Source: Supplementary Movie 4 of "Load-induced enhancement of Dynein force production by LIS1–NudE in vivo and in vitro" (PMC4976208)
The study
The authors use an optical trap (a focused laser that pulls an object back to its centre) to oppose the movement of lipid droplets in living COS1 cells. They ask how the microtubule motors kinesin and dynein perform against such an obstacle. Microtubules in these cells are mostly radial, with plus ends towards the periphery, so minus-end motion is towards the cell centre.

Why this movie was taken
It is one of a series of typical examples of trapped droplets, apparently in untreated cells (no knockdown is mentioned). The image is label-free differential interference contrast (DIC), a single panel; droplets show a bright and a dark side. Trapped droplets in the study were about 400-760 nm across. The trap does not move; it is placed over a moving droplet and then un-shuttered. Its position is not labelled here, and the thin square and small dark spots are not explained. The printed clock runs from 18:38:22.42 to 18:39:19.64, about 57 s. The caption gives a 1 µm scale bar, but none is evident in the first and last frames.

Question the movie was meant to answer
How does a moving lipid droplet behave over time when a fixed optical trap opposes its motion?

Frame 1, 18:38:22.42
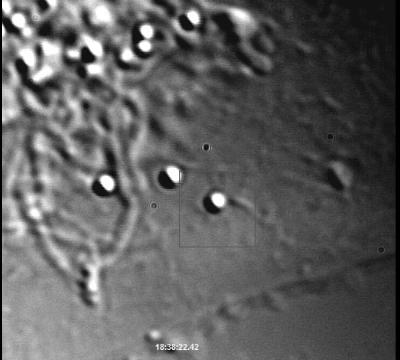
This is the thin outer part of a COS1 cell, where lipid droplets are carried along microtubules. Each droplet is a core of neutral lipid wrapped in a phospholipid monolayer, with proteins on its surface that recruit kinesin and dynein. Its high refractive index gives the strong bright-and-dark DIC relief, and also lets a laser grip it without an added bead. Kinesin walks toward the plus ends at the periphery and dynein toward the cell centre. A fixed trap acts like a spring, so the further the motors haul a droplet from its centre, the harder it pulls back, until they stall, let go or hold on.

The cell centre probably lies toward the upper left, where droplets and other organelles crowd together; the lamella thins toward the faint cell edge at lower right. Long, winding tubules, probably mitochondria, extend into it. Three well-separated droplets sit in this thinner cytoplasm, one inside the thin square, which makes it a likely trap target, though the trap is unmarked. A faint thread-like structure lies beside that droplet on its peripheral side, but whether it is a track is unknown. Microtubules and motors are not visible, and one frame cannot show whether any droplet is moving or already held.

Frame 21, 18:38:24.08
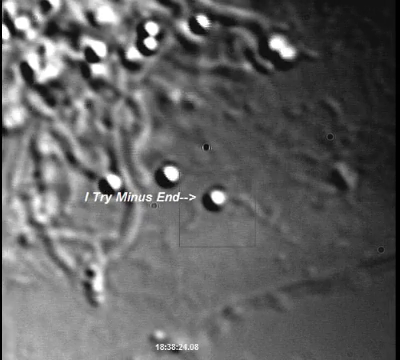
The printed labels now identify the droplet beside the thin square as the moving target, confirming my guess, and mark a first try toward the minus end, the direction dynein would drive it. The droplet gains very little ground, creeping only about a tenth of its own width toward the cell centre. In the last third of a second the surrounding droplets, tubules and cell edge all shift together, probably a stage movement, yet the target does not follow. That fits a hold by the fixed trap, with dynein probably pulling against its restoring force, but inward motion that happened to cancel the shift would look similar. When the trap was un-shuttered is not shown.

Elsewhere transport continues. Near the crowded interior, a bulky body sharpens into two touching bright bodies, probably droplets, as it travels about two droplet widths outward, the direction expected of kinesin. The neighbouring droplet jitters and ends slightly nearer the centre.

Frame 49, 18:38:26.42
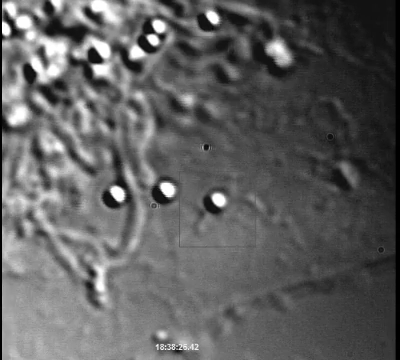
The trap wins the droplet's first minus-end attempt. The droplet creeps inward until about 24.75, then snaps back by nearly a fifth of its width within about a sixth of a second, landing within about 2% of its width of where it sat before the attempt. Its surroundings do not jump with it, so a shift of the local cytoplasm cannot explain the recoil. The inward-pulling motors, probably dynein, seem to have let go or slipped, and the trap's spring force drew the droplet home. In later COS1 experiments of this kind, droplets whose attempt failed likewise fell back fast to the trap centre (PMC6335402). It then stays still and the attempt label disappears.

Nearby droplets show that transport in this cytoplasm has not stopped. The two between the target and the interior each shift about half a width or more, broadly toward the near cell edge, then settle. The one beside the long tubule moves first, and the one nearest the target moves at about the time of its setback. The tubules barely follow, so this is not simply stage motion; short motor-driven runs are likely, although track polarity cannot be seen here. The paired bodies have stopped advancing outward and now overlap, perhaps by turning.

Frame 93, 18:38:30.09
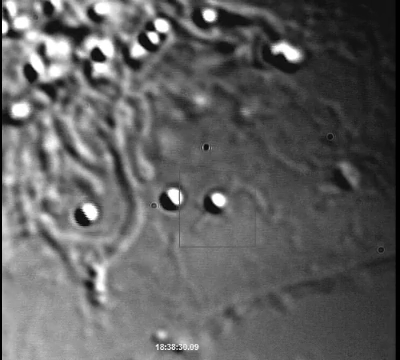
The trapped droplet now makes no progress in either direction. It holds its place to within a small fraction of its width for the whole 3.7 s, and no new attempt label appears. After the failed inward try, the trap's restoring force is probably enough to hold a droplet whose motors have let go or are not pulling together; a balanced tug between kinesin and dynein would look the same.

Untrapped cargo shows that motors still work nearby. The droplet beside the long tubule waits until about 28.75, then breaks away and covers more than one width within 0.7 s before slowing. This burst suggests motor transport rather than diffusion, but it runs across the presumed radial direction, so the motor cannot be named. The droplet nearest the target wavers back and forth, ending nearly half a width closer to the cell edge. A fainter body farther up the lamella, probably a vesicle or small droplet, moves outward, as expected of kinesin. The paired bodies separate into two clearer lobes as they edge outward, though refocusing may add to this.

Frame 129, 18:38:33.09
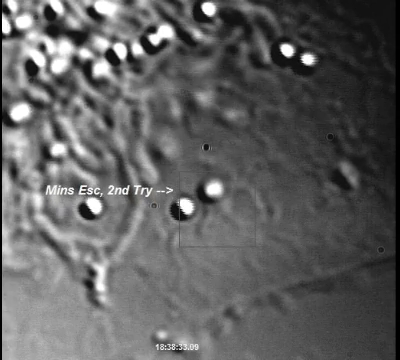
The trapped droplet now makes a stronger inward attempt, labelled by the authors as a second minus-end try. It stays put until about 31.5, advances steadily until about 32.6, then roughly doubles its pace, so that by 33.09 it lies nearly half its width toward the interior, more than twice the reach of the failed try. The cell edge and the lower tubules barely move, so stage drift cannot explain it. Probably more dynein has engaged after the earlier setback: if the trap is still on, its pull should initially grow with distance, so speeding up means motor force is winning or the droplet is nearing the weaker rim of the trap. Its softer outline suggests it has also changed height. Full escape is not yet shown.

The neighbouring droplet may contribute. It first closes in, then sidesteps toward the near edge just before 32.1, as the target starts moving; contact, a shared track or attraction to the trap are all possible. Farther up the lamella, the paired bodies separate into two distinct droplets, supporting the earlier reading, and another droplet sharpens into focus among the tubules.

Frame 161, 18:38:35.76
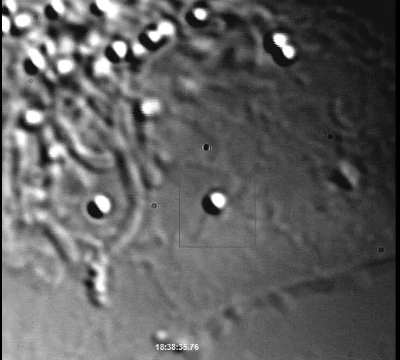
The droplet's second minus-end attempt succeeds: its motors pull it out of the trap. It keeps heading inward and by 34.09 is well clear, covering about two imaged droplet widths per second. Given the study's droplet sizes that is probably one to two micrometres per second, since DIC makes droplets look wider than they are. That speed and direction suit dynein. This rapid run suggests the motors had been held back by the trap's force rather than switched off. It blurs near the tubules around 35.43, then reappears sharply slightly farther out, probably a brief reversal, though it may be hard to track while out of focus.

As the target leaves, the neighbouring droplet moves more than its own width into the vacated spot by 34.09, about one width of it in the last third of a second, and then stays put; the authors label it another LD. It settles within about 2% of a width of where the first droplet had been held, which fixes the trap centre and shows the trap is probably still on, supporting attraction as the cause of its motion. Two droplets in one trap are common in this assay (PMC6335402). Its arrival may have helped displace the target, but the target was already accelerating inward. Farther up the lamella, the paired droplets close up again and shift inward.

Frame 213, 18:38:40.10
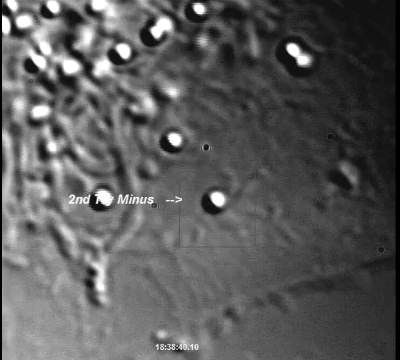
The neighbouring droplet, now held in the trap, makes brief pulls of its own, which the authors number afresh. As a "1st Try Plus end" label appears at about 37.3, the droplet shifts outward by roughly 5% of its width, stays there for about a third of a second and is back by 37.8. A "2nd Try Minus" label follows at about 39.9, and by 40.10 the droplet has shifted about 4% inward. Both shifts are several times its usual jitter and run in the labelled direction, so kinesin and then dynein probably pulled in turn. The trap's spring force easily wins the first contest.

The escaped droplet reverses and heads back outward, confirming the brief reversal suggested earlier. It covers about one width by 37.10, stalls with only small wavering until 38.76, then gains more than half a width. It still lies about three widths from the held droplet, probably too far for the trap to pull it, so kinesin is the likely driver. The run is slower than the inward escape, and its pause suggests motors letting go or opposing each other.

A droplet sharpens beside the crowded interior around 37 to 38, then disappears as fuzzy bodies emerge farther out, possibly the same cargo travelling out of focus. The paired droplets turn while staying together, then shift outward mainly after 39.4.

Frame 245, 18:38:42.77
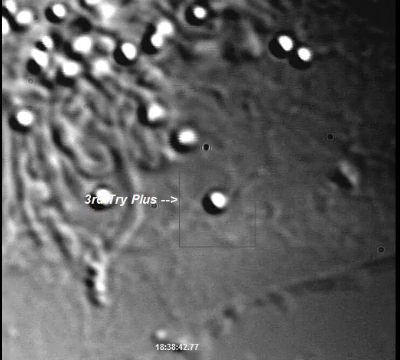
The trap ends the held droplet's "2nd Try Minus": its inward shift peaks at about 5% of its width at 40.27 and is gone by 40.60, and the label goes by 41.10. Dynein probably pulled for under half a second before letting go. A "3rd Try Plus" label appears by 41.77, so the authors attribute an outward, probably kinesin-driven, attempt to the same droplet. Any movement then, at most about 2% of its width near 42.10, lies within its usual jitter. In this assay even detachments within 200 nm of the trap centre count as attempts and are scored with a faster position detector (PMC6335402), so a real pull could be too small or brief to see here.

The escaped droplet keeps edging outward, gaining about half a width, with its clearest step between 41.43 and 41.77. This slow, uneven advance still suits intermittent kinesin pulling.

Beside the interior, one fuzzy body sharpens into a droplet as the farther one fades, so they may be separate cargoes changing height. Deeper in, another droplet moves nearly a width inward by 41.43, suggesting dynein transport. The paired droplets spread apart, the inner one moving farther inward, so they are at most loosely attached.

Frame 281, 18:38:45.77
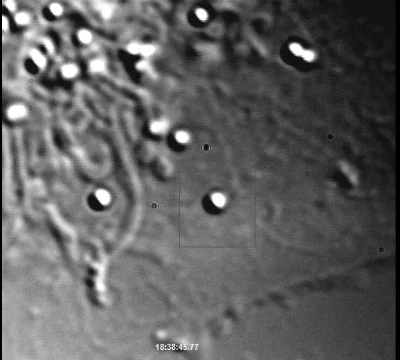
The trap still wins: the held droplet does not visibly advance when the authors' "3rd Try Plus" label disappears by 43.27. An outward pull by its kinesin, if there was one, probably failed or was too small to see, and no new attempt is marked.

The escaped droplet's slow outward advance gives way to a round trip. It blurs by 43.27, moves almost one width broadly toward the near cell edge by 43.77, then returns and sharpens by 44.77, with little net gain. Its free motion suggests repeated switching between opposing motors, or a move to a track at another height. Tracking the same droplet through the blur is probable but not certain.

A droplet nearer the interior travels about two-thirds of a width outward, mostly after 43.77, as kinesin would drive it, and nearly touches the escaped one. The paired droplets close up and overlap again as the inner one moves back outward, and several interior droplets crowd together. Motor transport therefore continues around the stalled cargo.

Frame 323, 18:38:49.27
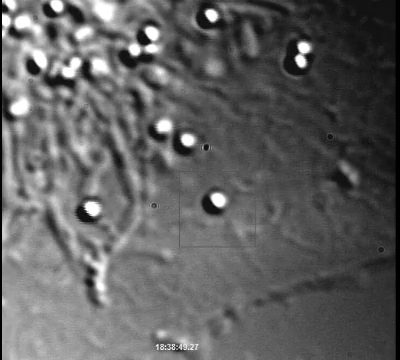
The trap keeps its droplet stationary for all 3.5 s and no new attempt is marked, so any motor pulling is either balanced by the trap's force or too small to see. Its neighbours stay mobile, which argues against a general halt in transport.

The droplet beside the long tubule rests until about 48.77, then jumps nearly one width in half a second, away from that tubule. This second pause-and-burst again suggests motors engaging, but the path runs across the presumed radial direction, so the motor remains unknown. The escaped droplet gains under half a width outward by 47.44, then only wavers.

The paired droplets turn through roughly 100 degrees while staying in contact, mostly after 47.44. They may be more firmly linked than I suggested, with uneven motor pulls probably turning them. A thin tubule below the long one pushes its tip more than a droplet width toward the cell edge by 47.44, then draws back, perhaps by motor pulling or microtubule movement. Interior droplets also begin to separate after about 48.

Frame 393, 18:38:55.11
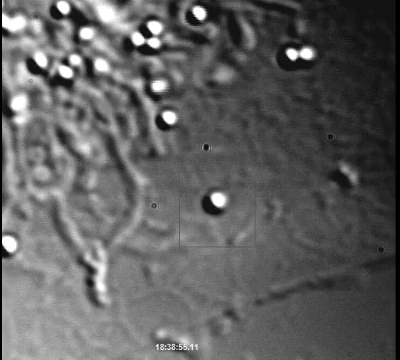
The escaped droplet returns to the interior while its neighbour in the trap stays fixed, with no attempt marked. Free of the load, the escaped droplet slips past the nearby droplet by 51.11, then makes its fastest run, roughly 1.7 widths by 52.11; in all it covers about three widths, a speed and direction that suit dynein. It then edges back outward by about half a width, probably on kinesin, another switch of direction. Close passage makes identity probable rather than certain. The droplet it passed drifts slightly inward.

The droplet beside the long tubule crosses to the opposite arm of the forked tubule, dwells there until about 52.11, then runs more than two widths away by 54.11, blurring as it changes height. This is clearly directed transport, though its track polarity remains unknown.

The paired droplets rock back and forth before ending side by side along a new axis. Staying in contact through this supports a physical link, with competing motor pulls or cytoplasmic jostling turning them.

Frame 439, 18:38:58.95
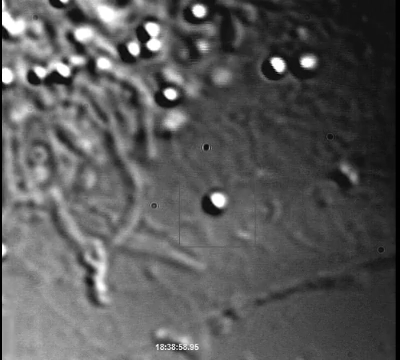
The trap still holds its droplet motionless, with no attempt marked, while other cargo nearby keeps moving. Any motor force on this droplet is balanced or too small to displace it visibly.

The escaped droplet, if correctly followed, blurs and shifts more than one width outward and sideways by 55.78, then hovers until about 57.8. By 58.28 it has returned nearly one width inward and sharpened, probably another switch between kinesin and dynein. Its neighbour blurs meanwhile, so the two probably change height in opposite directions, although an exchange of places cannot be excluded.

The paired droplets rock, then separate to roughly twice their spacing, mainly between 57.11 and 57.78, as the inner one moves inward. This weakens my suggestion of a firm physical link.

The thin tubule below the long one extends about 1.5 droplet widths toward the cell edge, mostly by 57.78, and this time stays extended. Kinesin pulling at its tip is likely, but growth attached to a microtubule end could look alike.

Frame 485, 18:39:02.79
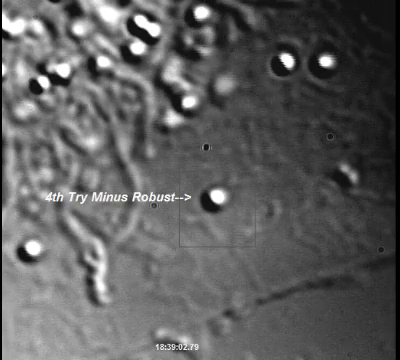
The held droplet breaks its long stall: its motors, probably dynein, begin dragging it against the trap. Apart from an unlabelled inward shift of about 3% of its width around 38:59.6 to 39:00.1, which then vanishes, it stays fixed until about 39:01.8. It then creeps roughly an eighth of its width toward the interior by 02.79, as the authors mark a "4th Try Minus Robust". The nearby cell edge does not shift with it, so drift is unlikely. The step is small, perhaps 0.1 to 0.2 µm, and the trap still confines the droplet, yet it is already more than twice the reach of this droplet's earlier inward try. More dynein may have engaged, or kinesin may have let go, but the frames cannot separate these.

The sharp droplet taken as the escaped one moves nearly a width outward and sideways, mostly by 01.45, suggesting another kinesin run. A droplet from the interior side of the forked tubule enters more than a width into view, fastest just before 00.78, then slows.

The thin tubule I called stably extended retracts by about 1.5 droplet widths between 00.12 and 01.45, so its tip attachment was temporary. The paired droplets close up, then spread apart again.

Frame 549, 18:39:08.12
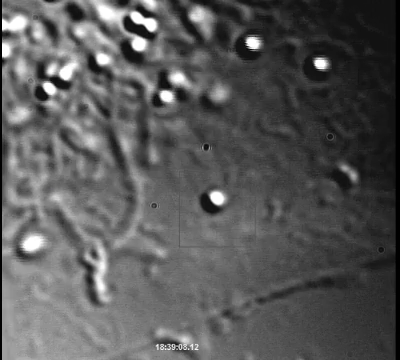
The trap wins again: the droplet's "4th Try Minus Robust" ends without escape. It inches inward to about a fifth of its width by 04.6, then snaps back nearly to the trap centre within about a sixth of a second. Nothing beside it jumps too, so drift is excluded. Its motors, probably dynein, let go or slipped, and the spring force pulled it home. The pull lasted nearly 3 s, far longer than this droplet's earlier inward try, which may be what "Robust" means. The droplet then rests for about 2.5 s, but at about 07.3 it steps inward again, by a tenth of its width in a third of a second, and keeps most of that gain. No label marks this, but dynein has probably re-engaged.

Free cargo moves much further. The droplet taken as the escaped one runs about one width inward between 04.45 and 05.46, as dynein would drive it. The inner of the paired droplets steps inward, returns partway, then runs nearly a width inward by 07.12, leaving its partner behind; the two are clearly separate cargoes now.

The thin tubule below the long one re-extends about two droplet widths outward by 06.46 and remains out, which suggests repeated pulling or renewed microtubule attachment.

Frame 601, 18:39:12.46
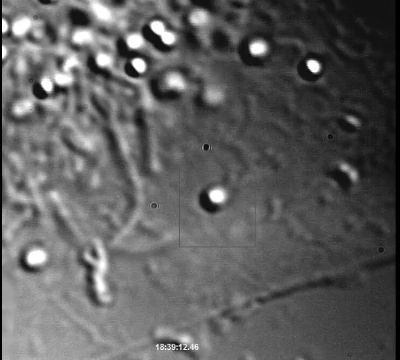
The held droplet keeps up a quiet inward pull against the trap. Starting already displaced from the trap centre, it gains nearly another tenth of its width, mostly by 10, and holds there to 12.46 at about a sixth of its width from the centre, without snapping back. The trap would recentre an unattached droplet, so a sustained offset suggests that dynein stays attached and bears the load. The authors mark no attempt, and slow settling of surrounding cytoplasm or a change of height, which also softens its outline, could add to the offset.

The droplet taken as the escaped one wavers against its blurred neighbour until about 10.3, then covers roughly one width inward by 11.13 and stops, sharp, among the interior droplets. Dynein is the likely driver, so a similar cargo without the trap's load can still make long inward runs, though the close passage makes identity uncertain. After 11.13, two touching interior droplets shift nearly a width outward together, suggesting kinesin. A small body sharpens in the outer lamella by 12.46, having travelled there or changed height.

The thin tubule swings its tip toward the held droplet after about 09.5, growing longer and thinner. Stretching suggests a pull at its tip, which favours motors or microtubule attachment over passive drift.

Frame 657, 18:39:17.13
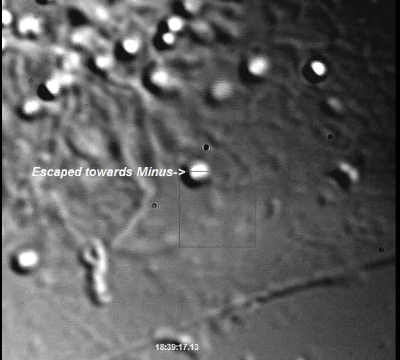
The held droplet finally beats the trap: its motors, probably dynein, haul it free toward the cell centre. It creeps inward by about a third of its width until 14.5, under the authors' "Successful Escape?" label, and holds most of that gain until 16.47. This is not a smooth stall: at about 15.8 it surges inward, then slips back by over a quarter of its width by 15.96. The slip stops well short of the trap centre and part of it is regained at once. That suggests the trap was still pulling then, and that some motors let go while others held. From 16.47 it advances about three-quarters of a width within 0.7 s, now labelled "Escaped towards Minus". Dynein that stays attached under load until more motors engage, or until the pull weakens near the trap's rim, would give this holding followed by a rush. The cell edge stays in place, so drift is unlikely, but trap shut-off at the last moment cannot be excluded from the images alone.

Meanwhile, the long tubule bends sharply toward the held droplet's former side, suggesting a local pull. Two interior droplets meet and their images overlap by 16.47, probably at different heights; fusion is not shown. Another droplet travels over half a width outward, as kinesin would drive it.

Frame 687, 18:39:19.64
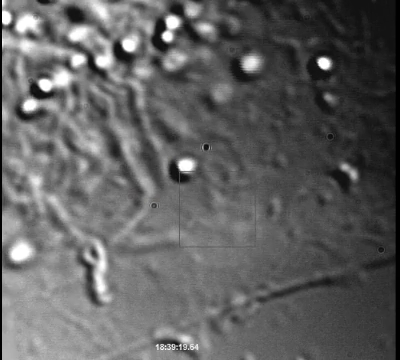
The escaped droplet consolidates its breakout: its motors, probably dynein, carry it another half width toward the cell centre by about 18.47, after which it only edges on. It is now nearly two widths from where it was held, keeps its gain and stays sharp, so the trap no longer draws it back. The advance is slower than the rush just before, and much slower than the first droplet's escape run. Fewer engaged dyneins, opposing kinesin or an obstacle such as the nearby tubule could each slow it; leftover trap pull is less likely this far out.

The overlapping interior droplets shrink to a faint blur by 19.13 and resolve into two separate fuzzy bodies by 19.64, which argues against fusion and for two cargoes leaving focus.

Across the movie, both droplets left inward after earlier failed pulls, the second after about 40 s of holding. That pattern fits persistent, repeated dynein effort, but two escapes cannot establish a rule.

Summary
In the thin COS1 lamella, lipid droplets are carried by motors not visible here, kinesin outward and dynein inward, while the fixed trap pulls a held droplet back like a spring. The first droplet crept inward from about 18:38:23.5, snapped back at about 18:38:24.9, stayed held, then advanced from about 18:38:31.5 and was clear by 18:38:34.09. As it left, a neighbouring droplet moved into exactly its place, probably drawn in by the trap. The first droplet then reversed outward and apparently alternated direction, so its motors were probably switching, though its identity is less certain after close passages and blur.

The second droplet made very small pulls outward (18:38:37.3–37.6) and inward (18:38:40.1–40.4), matching labelled first and second tries, and no visible advance during the third, plus-end try. It crept inward from about 18:39:01.8 by a fifth of its width and snapped back by 18:39:04.8. It pulled again, unlabelled at first, from about 18:39:07.3, survived a partial slip at 18:39:15.96, and was labelled escaped by 18:39:17.13. Free droplets kept moving throughout, so the stalls were local, not a general halt in transport.

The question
An opposed droplet mostly sits still, makes occasional small pulls that end in fast recoil to the trap centre, then pulls further and leaves. Both escapes were inward, as expected of dynein. The second droplet's labelled or sustained inward pulls grew longer, from about 0.4 s to nearly 3 s to over 9 s, and reached further. That fits the reported force adaptation of dynein-driven COS1 droplets, whose force and persistence rise with successive attempts and which needs NudEL (PMC6335402). The movie itself shows neither force nor motor identity, the trap is unmarked, and shut-off at the final moment cannot be excluded. Plus-end pulls were few, tiny or invisible. Two inward escapes cannot show that dynein outperforms kinesin; many force records would be needed.

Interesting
First, the first droplet turned back outward within about two seconds of escaping. Strain or lost load may bias motor switching, but untrapped droplets also reverse, so my confidence is low. Compare reversal rates after escape with those of untrapped droplets in the same cell, then repeat with dynein or kinesin inhibited.

Second, the thin tubule, probably a mitochondrion, repeatedly extended and retracted its tip (18:38:47, 18:38:57–18:39:01, 18:39:06). Its return outward suggests a reused track or intermittent kinesin attachment. The movements are clear, the mechanism is uncertain. Image mitochondria and microtubules together, and perturb kinesin-1 or microtubule growth.

Third, the long tubule bent sharply toward the held droplet's former side around the second escape and remains kinked at 18:39:19.64. A shared microtubule or a droplet–mitochondrion contact might transmit force, but coincidence is quite possible. Label both organelles and microtubules, pull droplets with the trap, and test whether tubule bending follows, with contact proteins depleted as a comparison.

